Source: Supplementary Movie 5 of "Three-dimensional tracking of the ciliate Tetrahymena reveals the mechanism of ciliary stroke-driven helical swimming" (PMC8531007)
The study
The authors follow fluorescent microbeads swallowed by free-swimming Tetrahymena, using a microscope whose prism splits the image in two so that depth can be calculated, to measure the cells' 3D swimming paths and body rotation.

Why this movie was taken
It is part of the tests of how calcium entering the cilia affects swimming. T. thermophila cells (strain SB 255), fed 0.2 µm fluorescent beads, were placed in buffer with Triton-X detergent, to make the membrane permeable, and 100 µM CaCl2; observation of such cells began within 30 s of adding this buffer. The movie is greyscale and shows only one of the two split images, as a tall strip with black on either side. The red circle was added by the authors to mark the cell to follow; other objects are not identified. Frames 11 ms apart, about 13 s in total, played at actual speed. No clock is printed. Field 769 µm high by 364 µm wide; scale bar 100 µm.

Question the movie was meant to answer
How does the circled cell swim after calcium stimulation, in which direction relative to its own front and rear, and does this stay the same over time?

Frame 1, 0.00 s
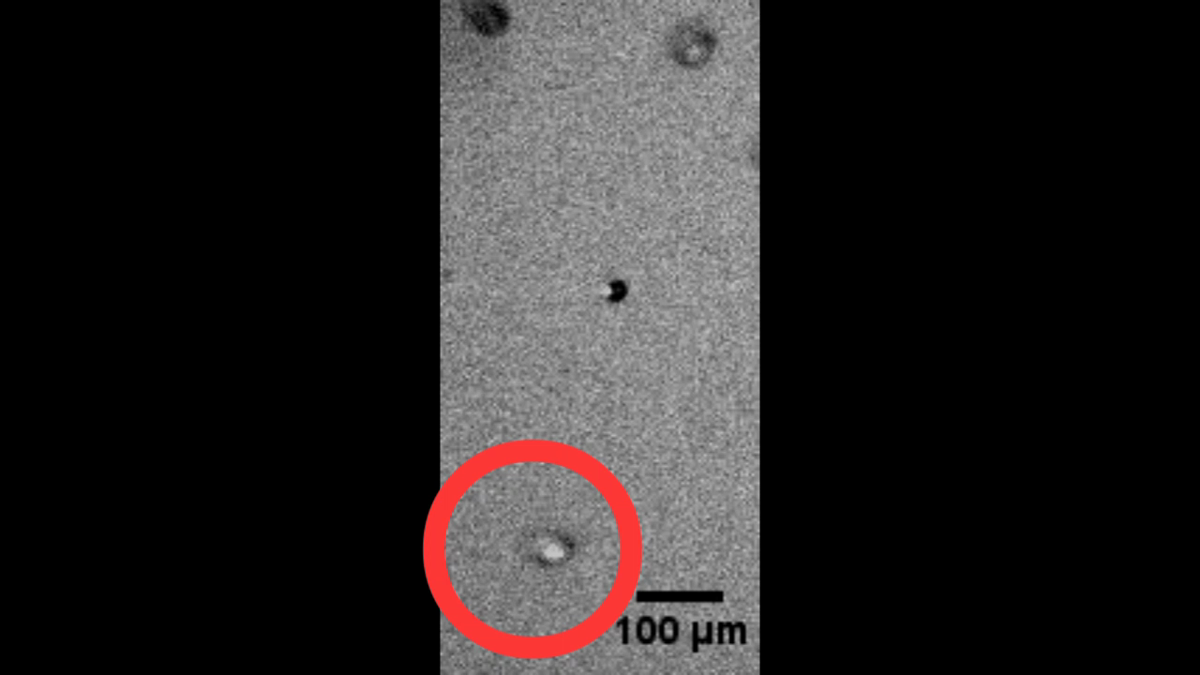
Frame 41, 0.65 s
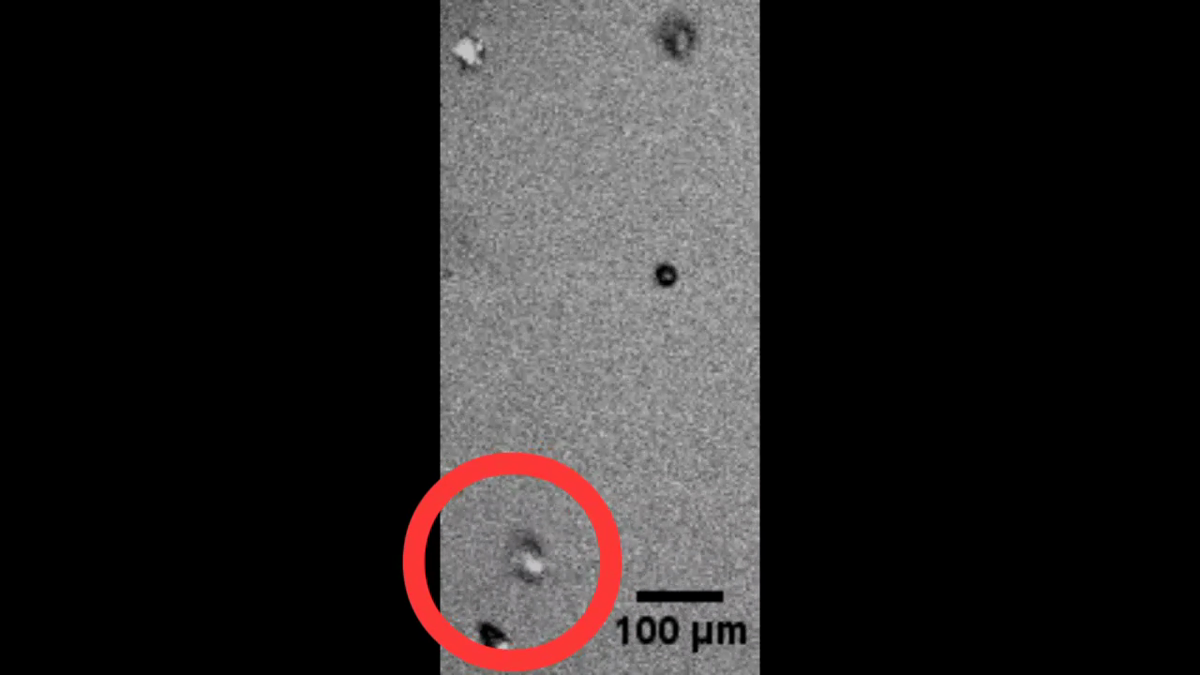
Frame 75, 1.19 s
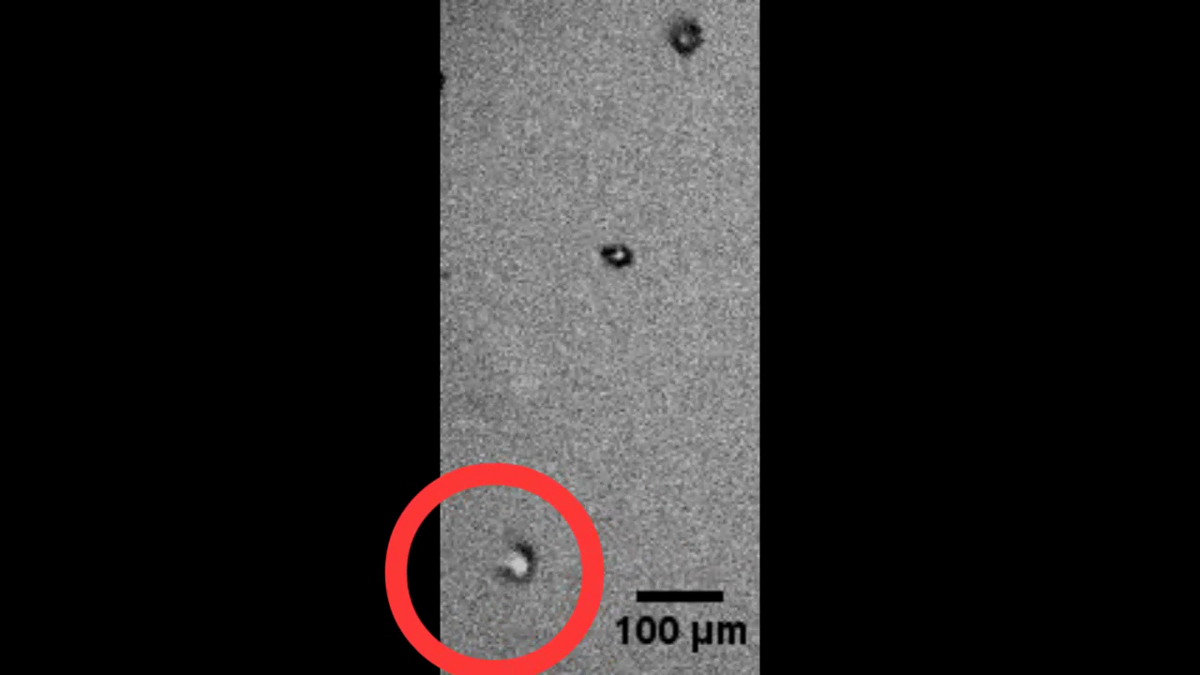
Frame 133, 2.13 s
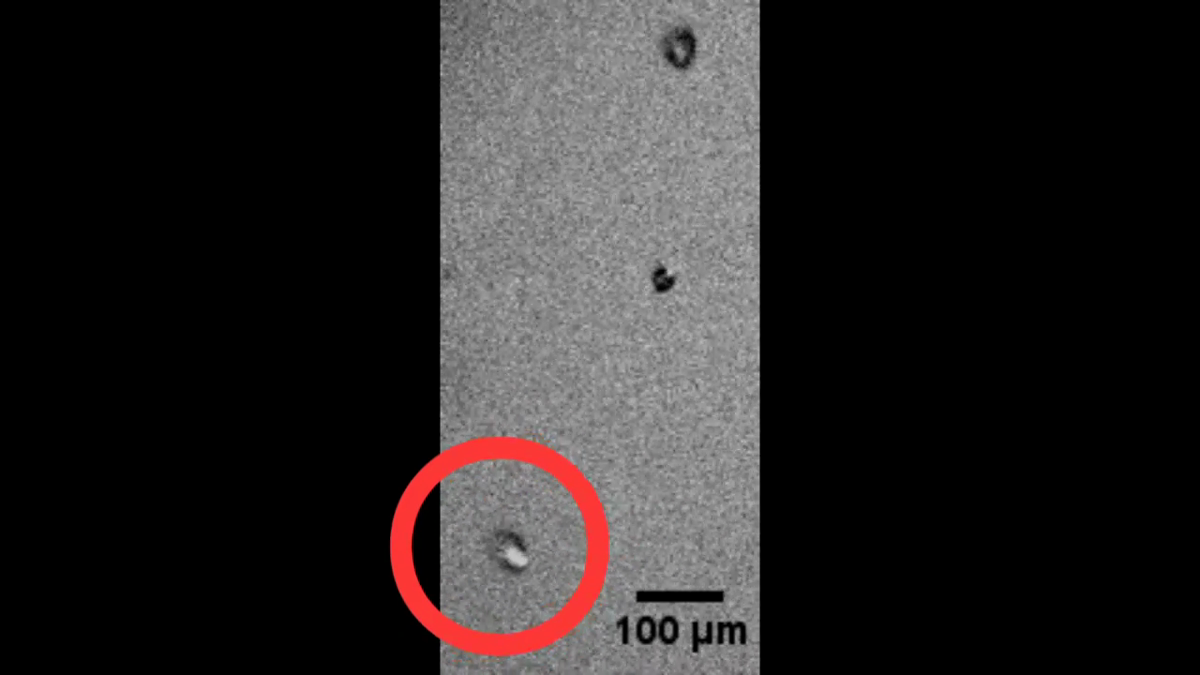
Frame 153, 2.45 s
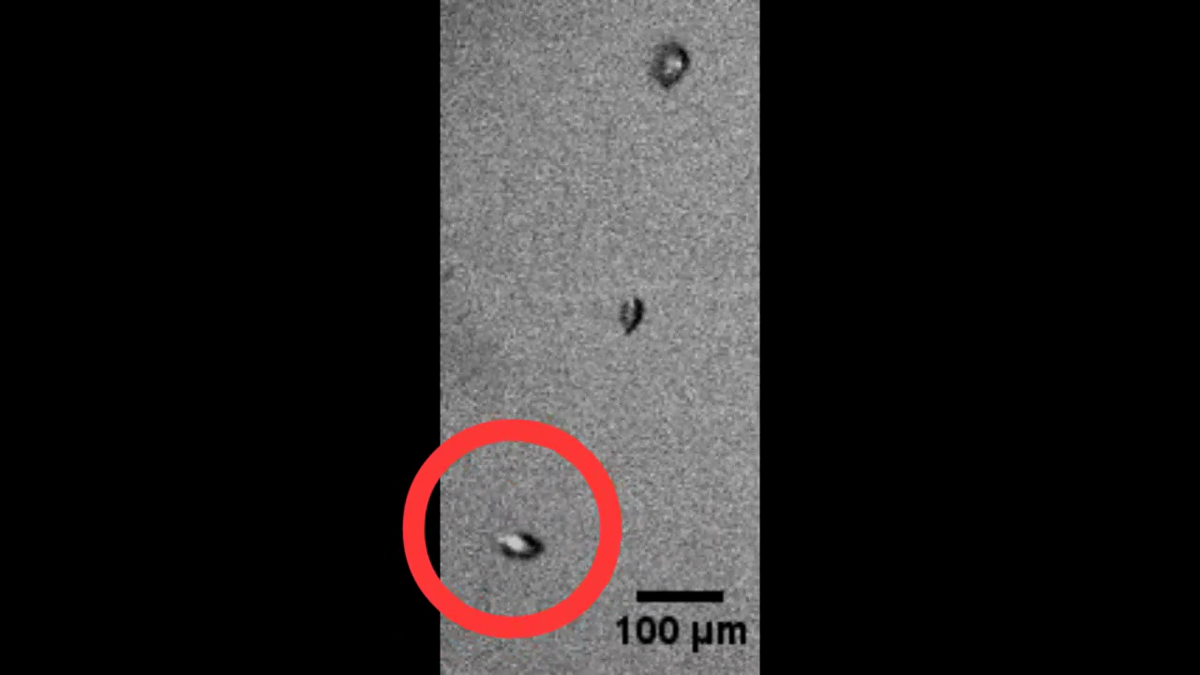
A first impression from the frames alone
One detergent-treated cell backs up and recovers twice in an unchanged bath. The cell goes slowly bright end first to about 1.4 s, dark end first to about 5.9 s, bright end first again from about 6.1 to 7.6 s, then dark end first to the end. A fully permeable membrane in constant 100 µM calcium should hold the ciliary calcium and give one lasting state. Repeated switching suggests that the cell still controls ciliary calcium (partial permeabilisation, pumping, resealing) or that its cilia sit near a threshold. The front/rear assignment is inferred, and no calcium or beat signal is present.

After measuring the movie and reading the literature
Calcium-treated Tetrahymena cell reverses repeatedly: already reported
One detergent-treated Tetrahymena cell really does back up, advance, back up and advance again, but the authors reported this themselves, and by their account the forward spells are an intermediate state and not a recovery; the cause is untested.

What could not be tested comes first. The movie has no calcium, dye or beat signal, so why the cell switches is open. A single image cannot give handedness, and my indirect test failed: body turning never stops in this movie, but it never reaches zero in Movie 4 either, where the authors' model requires rolling to reverse. Handedness below is the authors'.

What is seen is secure for one cell of one. Tracked directly and compared at equal body phase, it travelled bead end first for 28 um (0.4-1.3 s), pointed dark end first for about 250 um (1.9-5.5 s), bead end first for 29 um (6.2-7.4 s), and dark end first to the end. Each backing leg lasts two body cycles, so helix wobble is not the cause. Drift is unlikely but weakly controlled: of two moving neighbours in the first window one also moved left, and only one was linked in the second. My automatic test of front against rear was inconclusive; the assignment rests on the authors' figure and on shape seen by eye.

This is already in the source paper. The legend gives the same four legs; the text describes switching before adaptation; Methods count five switching cells of sixteen; Fig. 2c and Supp. Fig. 9 draw it. Of three other movies opened, none repeats it; Movie 4 changes direction once.

The title needs correcting. By the authors' account, recovered cells swim forward on a right-handed path, and these forward legs are left-handed, which they interpret as an intermediate state. On that account the cell does not recover twice.

The premise of a fully permeable membrane in a constant bath is not established. Triton was dilute, buffer was poured on just before recording and no ATP is listed. A living, partly permeable cell near its reversal threshold is my preferred inference, about 60%; uneven mixing, about 20%, cannot be excluded.

One measurement is not plotted in the paper for treated cells. Turning slows as forward speed rises (r = -0.82, 16 serial cycles; -0.49 to -0.75 among forward cycles), opposite to the trend across 60 normal cells (R = 0.81). Neighbouring cycles are strongly correlated, a shifted-series null reaches -0.76, and Movie 4's cell does not show it within either state. A Paramecium model already links speed and spin to calcium. I treat it as a lead from one cell, not a finding.

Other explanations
1. Uneven bath: buffer is poured on just before recording, so local calcium or Triton may fluctuate. Against: four alternating legs in 13 s need repeated gradients. About 20%; not testable here.
2. ATP depletion or falling beat rate. For: turning slows overall. Against: turning speeds up again before and during the second backing leg (period 0.84 to 0.61 s). About 10% as main cause.
3. Projection of the helix. Against: phase-matched net displacement over two cycles and a backward leg in the 3D path of Supp. Fig. 9c, inferred to be the same cell from its 11.2 s duration and length. The first backing leg is not in that plot. About 4%.
4. Drift. Only 2 moving neighbours in the first window, one partly sharing direction, and 1 in the second; a reversal by drift alone would also need the cell to stop swimming. About 4%.
5. Front and rear swapped. Against: authors' assignment and the pointed end leading in Movie 4's forward leg. About 2%.

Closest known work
PMC8531007 (source, opened): nearest. Same cell, treatment and four legs. Left as new: only a turning-rate against speed plot within a treated cell.
PMC9946239 (opened in passages): Paramecium; speed, rotation angle and spinning as functions of ciliary calcium, with spinning up about fourfold where velocity is zero. Same: graded coupling. Differs: intact cells, other species, spin peaks at the turn.
PMC4588038 (opened in passages): review; permeabilised Paramecium swim forward with Mg-ATP and reverse with micromolar calcium. No repeated switching in passages read.
PMC3657412 (opened in passages): intact Tetrahymena jerk back and forth in repellents; no handedness.
PMC12517402 (opened in passages): normal stroke direction in live Tetrahymena; no switching in passages read.

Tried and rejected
'Rolling never pauses, so it keeps its sense': withdrawn, because Movie 4 shows no zero either. Image-plane loop sign for handedness: in Movie 5 it flips near 2.5 s at no direction switch; in Movie 4 it flips near the change, but the sign depends on unknown depth tilt. Circle centre as track: an overlay. Bright-to-dark centroid axis: wrong sign at 3.87-4.71 s, replaced by a shape axis. First along-axis velocity plot: missing values, discarded. Taper skewness for front/rear: inconclusive. Background registration: uninformative.

